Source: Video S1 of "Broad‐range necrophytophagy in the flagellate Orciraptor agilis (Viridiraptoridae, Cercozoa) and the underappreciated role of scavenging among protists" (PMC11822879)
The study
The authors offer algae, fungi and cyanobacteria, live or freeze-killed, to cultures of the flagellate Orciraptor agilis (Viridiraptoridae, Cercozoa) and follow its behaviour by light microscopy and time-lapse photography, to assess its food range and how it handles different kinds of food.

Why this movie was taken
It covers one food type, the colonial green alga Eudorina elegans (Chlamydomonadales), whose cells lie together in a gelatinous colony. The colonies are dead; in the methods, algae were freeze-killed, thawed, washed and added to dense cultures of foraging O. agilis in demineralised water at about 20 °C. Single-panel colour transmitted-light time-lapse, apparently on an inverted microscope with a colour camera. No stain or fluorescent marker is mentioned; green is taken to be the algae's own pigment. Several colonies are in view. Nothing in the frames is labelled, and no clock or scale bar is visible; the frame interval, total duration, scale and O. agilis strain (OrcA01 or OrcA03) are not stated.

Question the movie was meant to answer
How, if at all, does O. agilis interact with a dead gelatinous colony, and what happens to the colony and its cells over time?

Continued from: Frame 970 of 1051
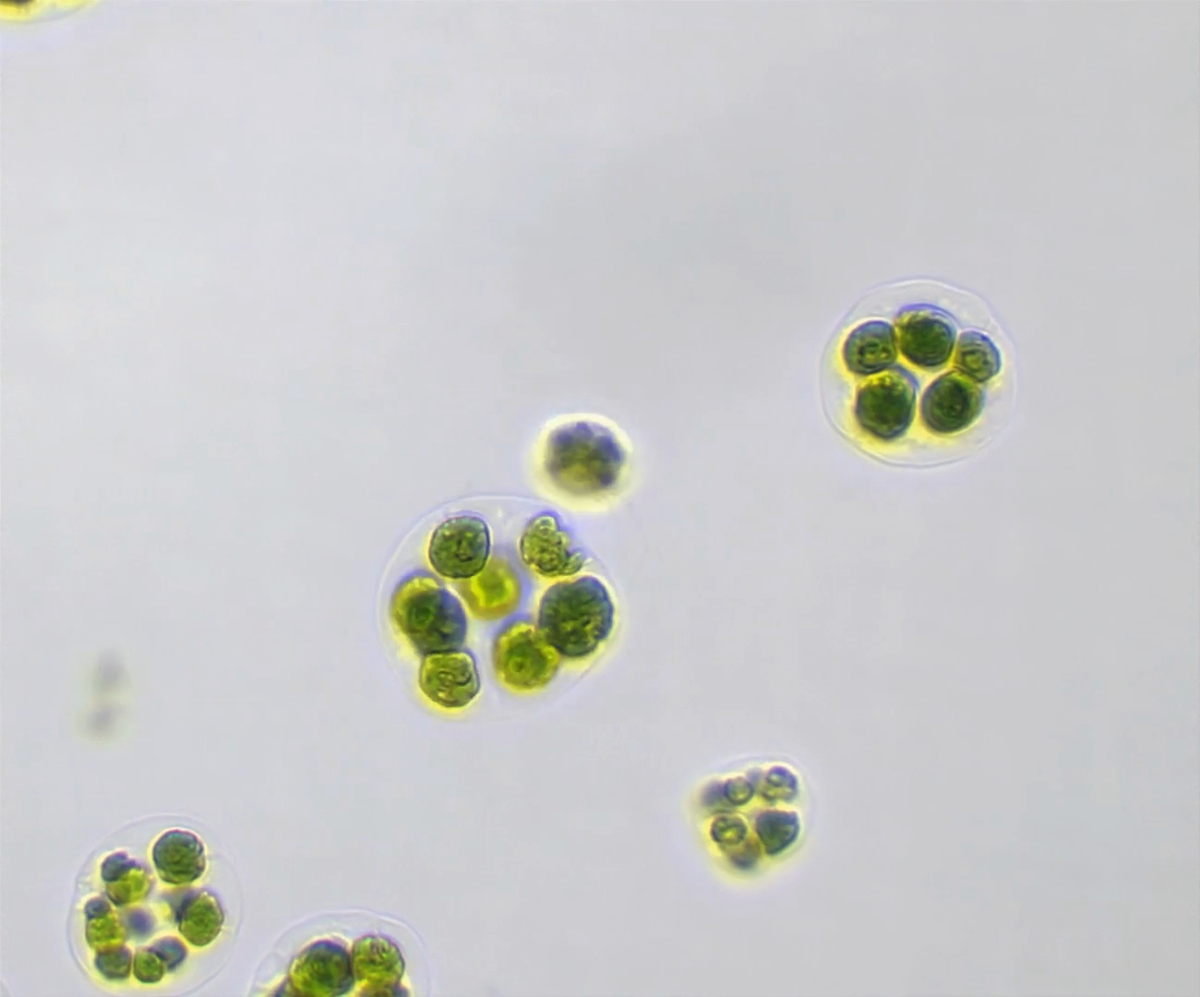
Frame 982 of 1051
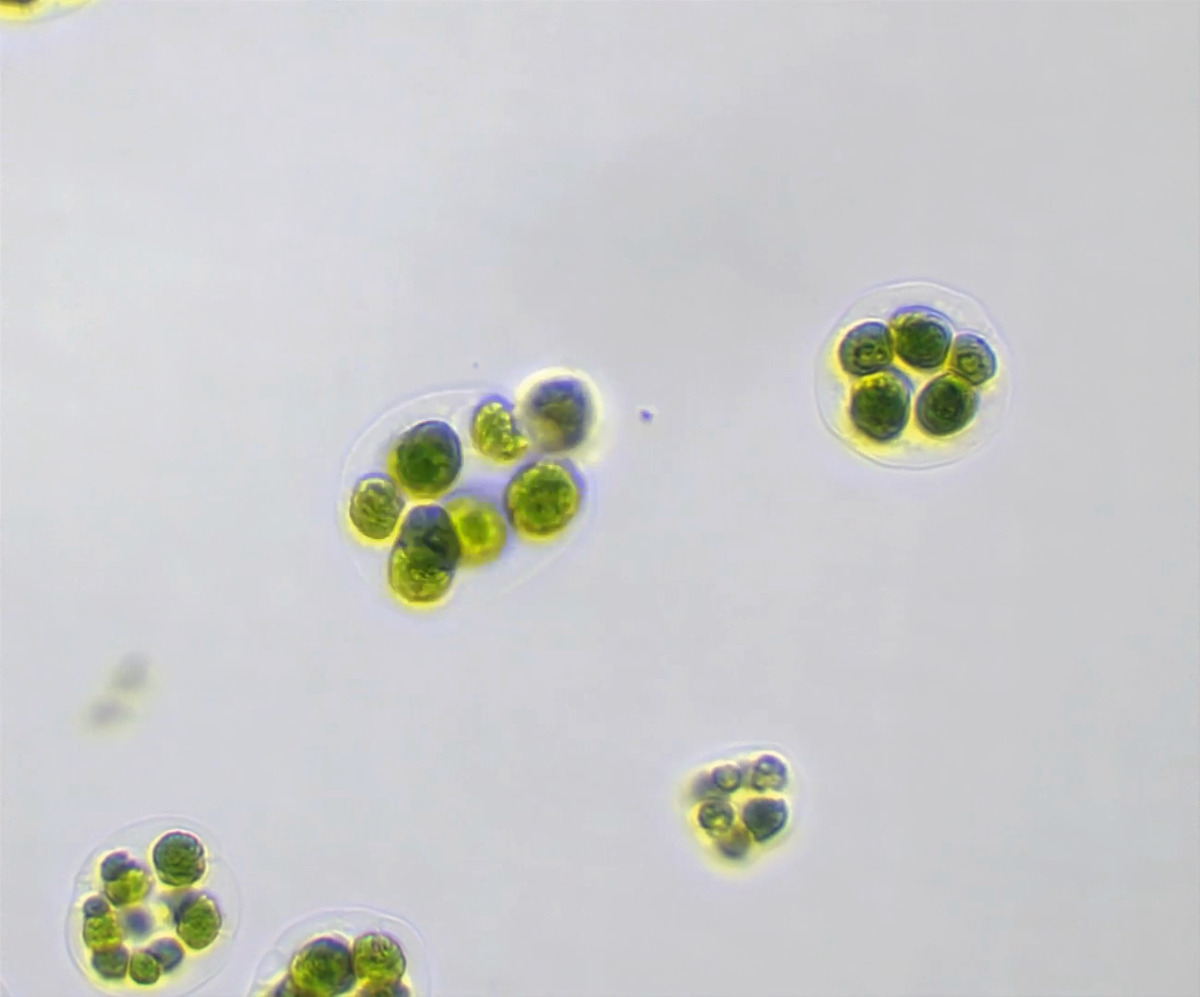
The flagellate is still coupled to the colony. As the colony swings first to one side and then back, and tips so that its algae overlap, the half-eaten alga keeps facing the flagellate. The gap between them narrows step by step until the flagellate's edge overlaps the colony boundary beside the cup-shaped alga.

A thin strand with a free tip shows briefly beside the flagellate, near the matrix, so at least one flagellum now trails along the colony. A flagellum lying on the gel, a shortening pseudopod, or adhesion at the old entry site could each explain this pivoting, though no attachment point is resolved and the tilt itself exaggerates the approach. The force is probably largely local, since this colony moves by about two algal diameters while its neighbours move by far less. But in the last frames the two free neighbours also twitch a little the same way, while colonies resting on the bottom do not, so the water moves too, either stirred by the flagellate or flowing on its own.

The flagellate remains round, with its pigmented contents on the side toward the alga. It may be returning for more, but no new transfer is seen; the cup keeps its pigment and the other algae look unharmed.

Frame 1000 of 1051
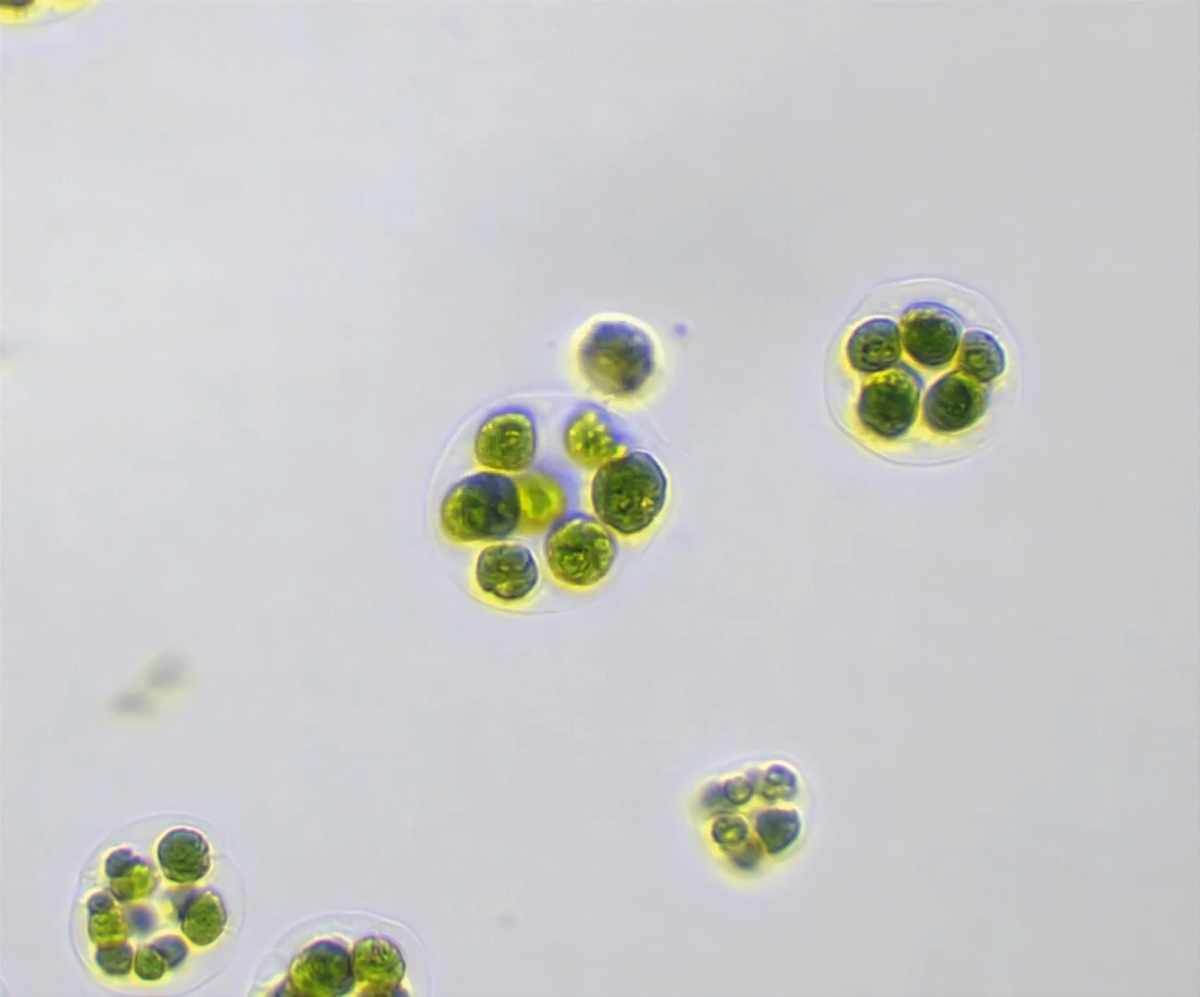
The flagellate remains linked to the colony, but it is not feeding visibly. The colony rolls one way, then back, then turns again and shifts by a little over one algal diameter, while the flagellate stays at its margin on the side of the half-eaten alga. Their separation opens and closes with the roll, so the steady approach I described, and the idea of a return to feed, are not supported: much of it was changing overlap.

Fine, thin strands flash beside the flagellate, probably its flagella moving. A flexible link such as a flagellum or thin pseudopod lying on the matrix, or sticky gel at the old entry site, would fit this pivoting, though no attachment point is resolved. A small particle stays about one cell width from the flagellate and swings around it, so it may be caught in a current or on a thread. The two free neighbouring colonies, pushed slightly a moment ago, settle back to their places while this colony keeps rolling, so the force is still probably mostly local.

The flagellate, now spherical and just outside the gel, keeps its dark and pigmented inclusions, probably food vacuoles. The ragged alga loses no further pigment, and the others and the matrix outline persist.

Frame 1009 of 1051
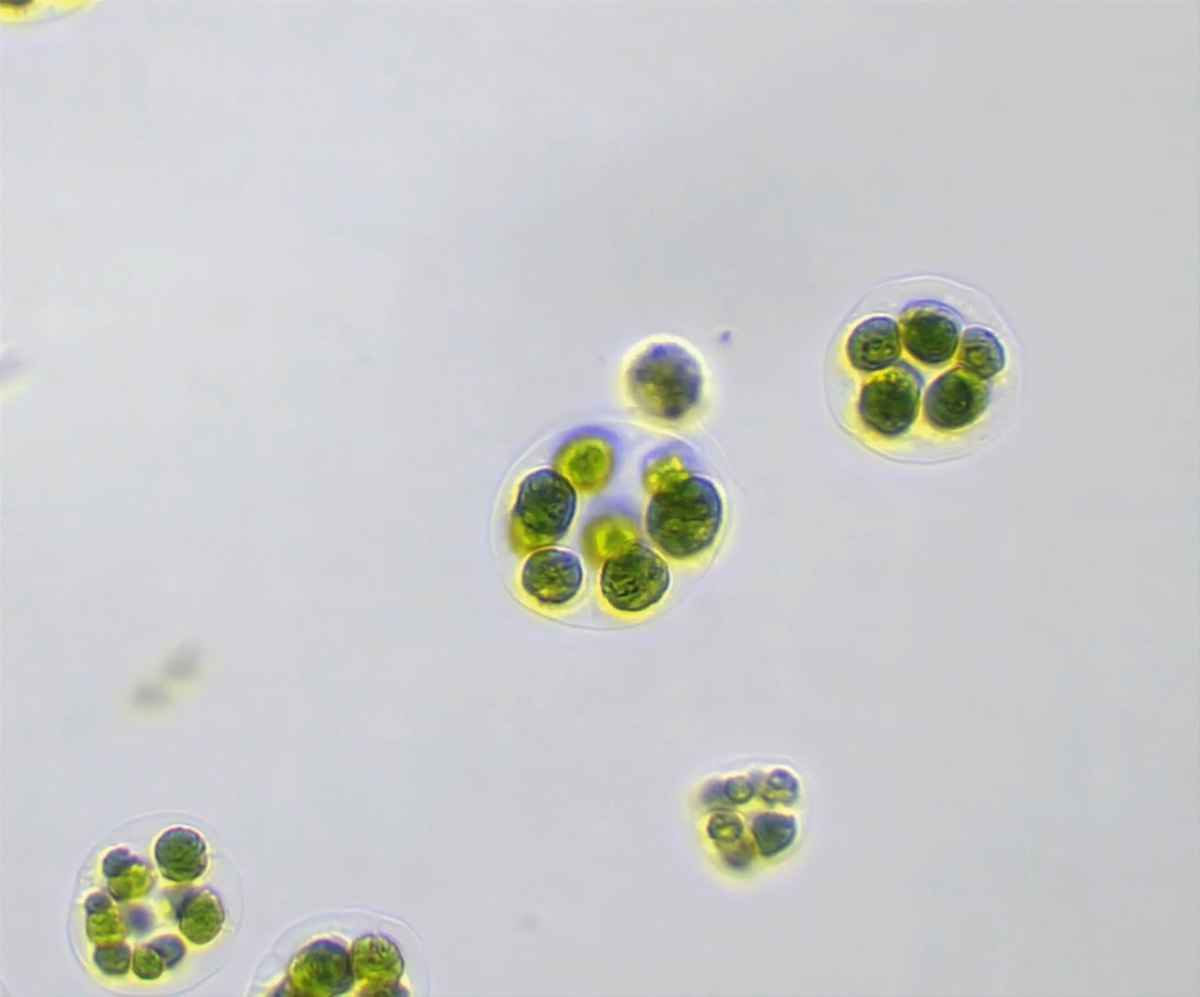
The Orciraptor stays coupled to the colony between feeding bouts. The colony rolls once, quickly, then holds its new tilt and slides slowly by a little under one algal diameter in all. The flagellate covers almost the same path and stays beside the half-eaten alga, so something flexible probably still links it to the matrix. The small particle beside it keeps its spacing too, as if caught on a thread or flagellum, though that is a guess.

A thin strand now runs from the underside of the flagellate along the colony's flank to a free tip. It moves with the flagellate, so it is probably its long flagellum lying along the matrix. In gliding cercozoans a trailing flagellum in contact with a surface is the usual gliding contact, so this strand could be what couples the two, although no pull along it can be seen.

The out-of-focus, two-lobed body drifts slightly the same way, so weak flow may add to the slow slide; the quick roll fits a local force better.

The flagellate, still round, keeps its dark and pigmented inclusions. The eaten alga looks smaller mainly because it tips out of focus, and no new transfer is visible.

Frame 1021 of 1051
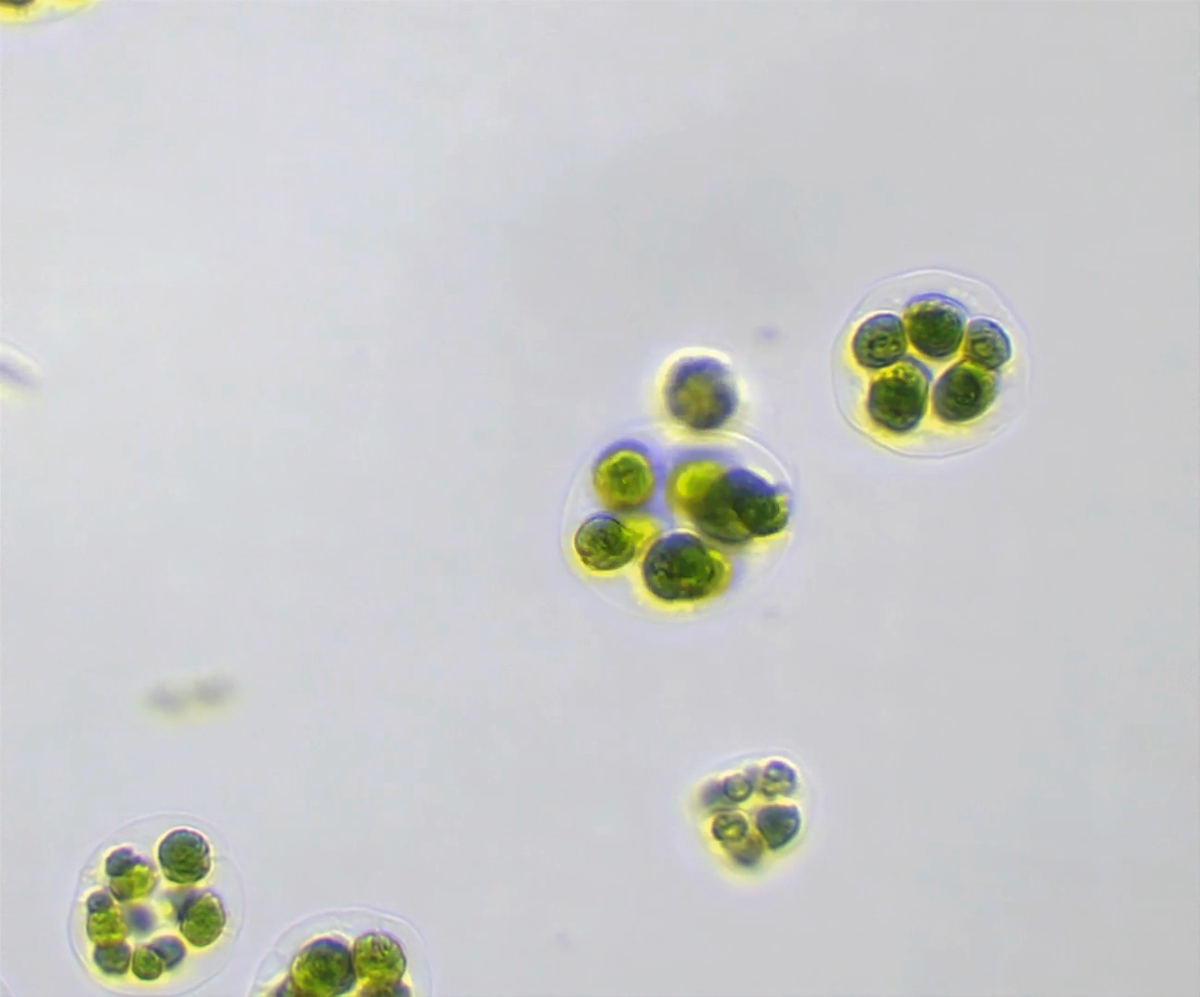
The fed Orciraptor is still coupled to the colony, and the link behaves as flexible rather than rigid. The colony first slides slowly with the flagellate. It then tips until the half-eaten alga disappears behind its large neighbour, and finally rolls quickly so that several algae overlap. The flagellate moves only a little over half as far overall, yet stays at the matrix margin. The long strand still lies between the flagellate and the colony's flank, and once a short strand projects from the opposite side of the cell, so both flagella are probably intact. A local pull through the trailing flagellum, a short pseudopod or sticky gel would fit, but no attachment point is resolved.

The small particle does not keep its spacing, as I said earlier: it comes closer to the flagellate, then moves away again. A slack thread could do this, though chance drift is also possible.

The flagellate remains spherical while its dark and pigmented inclusions change places, so the cell is turning or its food vacuoles are moving. No bridge or new uptake is visible. The roll makes the eaten alga uncertain to identify, so its altered appearance is not evidence of further feeding; the matrix outline persists.

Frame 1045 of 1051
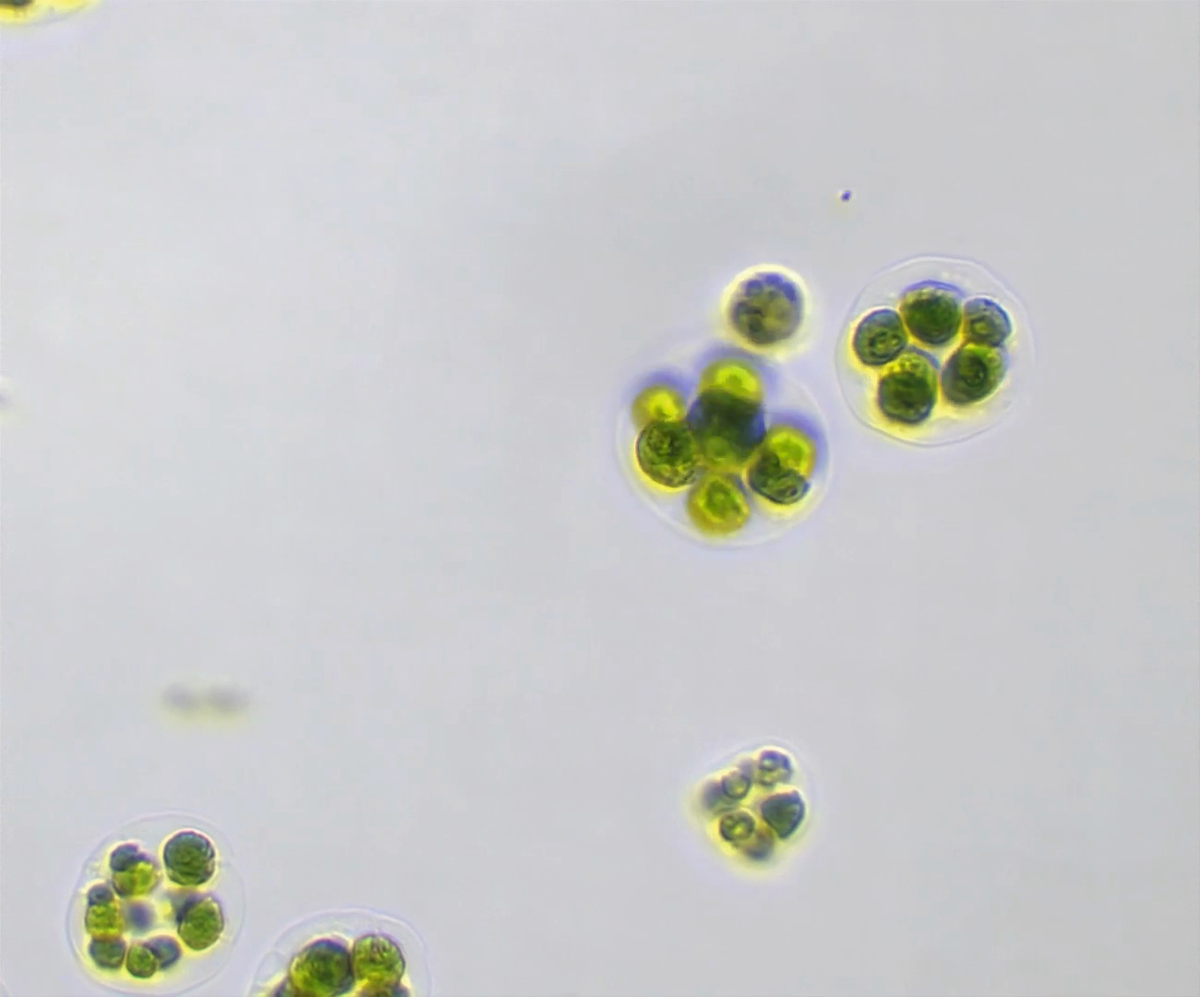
The fed Orciraptor and the colony are still coupled, and now they travel together. At first both shift only slightly while the colony tips back and forth; then, late and quickly, they move the same way by roughly one flagellate diameter or more, the flagellate leading and the colony trailing and rolling sharply. In the quieter part a single thin strand curves from the flagellate down to the colony's flank, probably the long flagellum lying on the matrix. This fits a flagellate towing the colony by a short, flexible link, the trailing flagellum being the one candidate that can be seen; beating, gliding and a pseudopod are not visible. The nearest free colony is nudged in much the same direction by a fraction of the distance, so moving water, stirred by the pair or flowing past, contributes as well.

The small particle also moves this way but ends farther from the flagellate, so a fixed-length tether is unlikely.

The flagellate stays spherical, with its pigmented and dark inclusions still changing places, as food vacuoles would in a turning or churning cell. No bridge or new uptake appears. The matrix outline and the other pigmented algae persist. A small, notched alga has emerged from behind its large neighbour, on the flank away from the flagellate; it is probably the half-eaten one, so the coupling no longer lies at the old feeding site.

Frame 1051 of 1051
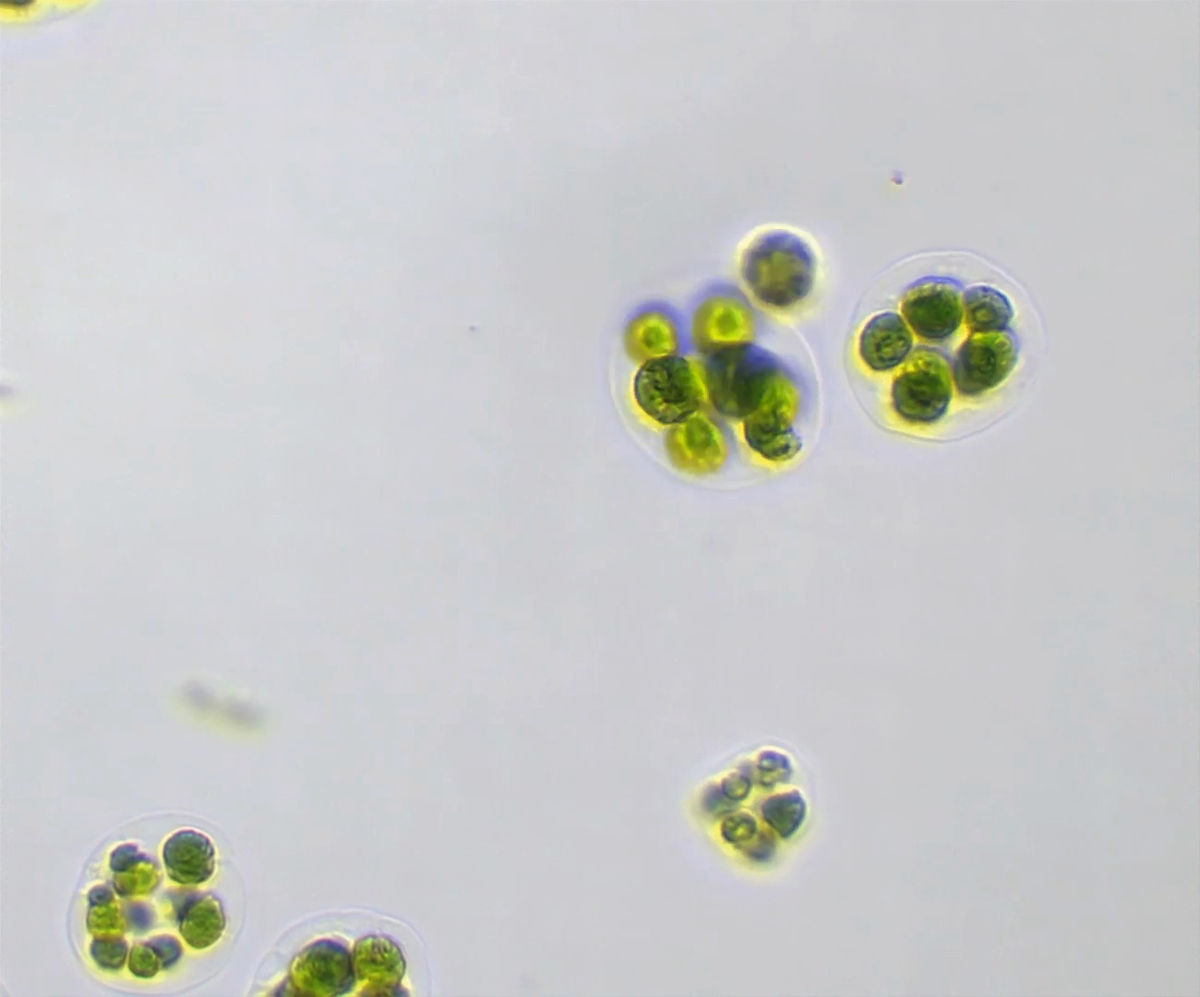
The fed Orciraptor ends the movie still travelling with the colony, which follows it and closes up on it. Both move the same way, fastest at first and then slowing, the flagellate by about half its diameter or slightly more and the colony somewhat farther, rolling until its margin meets or overlaps the flagellate's edge. A short, elastic or contracting link would do this, or the colony may simply coast into the flagellate; no link is visible now. The nearest colony drifts a little in broadly the same direction, so moving water, whether a current or stirred by the pair, may carry part of this motion. The particle moves off sideways on its own, so it is probably not tethered.

The notched, crescent-shaped alga stays on the flank away from the flagellate. It is probably the half-eaten one, so whatever holds the two together is no longer at the old entry site.

The flagellate stays round and full, without new uptake. Over the movie, one flagellate took part of one alga, piece by piece, through a local breach, while the surrounding matrix and most cells persisted.

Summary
Dead *Eudorina* cells remain a protected food store because the gel around them outlasts freezing. A colourless, granular cell, presumably *Orciraptor*, holds onto the largest colony from frame 1, its granules rearranging and two unequal strands, very probably flagella, lying still at its free end. No feeding is visible for roughly the first 300 frames. Near frames 303–313 a clear pseudopod, probably actin-driven, reaches through the gel and opens a furrow in the nearest alga. From about 400 to 550 small amounts of material pass up the neck and the flagellate slowly gains pigment. Between about 555 and 585 a lobe of the alga is pinched off and drawn whole into the flagellate, and further pieces follow near 600 and 680. Around 715–735 the alga is hauled toward the flagellate and a broad pigment-filled bridge joins them. Near 887 the bridge is cut, leaving a ragged, cup-shaped alga and a flagellate packed with fragments, probably in food vacuoles. Just after 951 the flagellate jumps out of the focal plane, and through 1051 it stays beside the rolling, shifting colony, often with a thin strand, probably its long flagellum, lying along the matrix. The colony's outer matrix and its other algae persist.

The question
The movie answers much of this. It shows that *O. agilis* can feed on a dead gelatinous colony: it attaches outside, reaches one cell through the gel (from about 303), and takes out part of its contents in separate pieces (clearest at 555–585). The colony is not dispersed; one alga is damaged and the others keep their pigment. Transfer is seen directly, because one lobe can be followed from alga to flagellate, and the flagellate's pigment rises in the same frames while an untouched neighbouring alga stays constant. The movie does not show how the gel was opened, whether digestion follows, or how often this happens, since only one attack is seen. Without a frame interval, its duration is unknown.

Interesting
First, attachment lasts for about 300 frames before the pseudopod appears. A long wait is normal on cellulosic algae, where perforation took about 45 min on *Mougeotia* and at least 4 h on *Actinotaenium* [PMC9721047]. Here the barrier is probably a glycoprotein gel, so other enzymes may be needed, or the cell may only be resting. Protease inhibitors, or comparing colonies with isolated, gel-free cells, would test whether the gel causes the delay.

Second, feeding goes bite by bite, and near 715–735 the whole alga shifts toward the flagellate by about a third of its diameter while its neighbours stay put. A contracting pseudopod could pull food closer through softened gel. The movement is certain, the mechanism is a guess. Actin staining, actin or myosin inhibitors and tracer beads in the gel would test it.

Third, the fed flagellate and colony move together (961–1051). The strand seen along the matrix suggests that the flagellate may be gliding on, or towing, the colony by its long flagellum, and a similar pale body beside another, displaced colony near frames 99–103 hints that this is not unique. But the nearest free colony shifts a little at the same moments, so moving water may contribute, and the notched alga ends up away from the flagellate, so the link is probably not at the feeding site. High-magnification, fast imaging in still water, with beads to report flow, could decide.

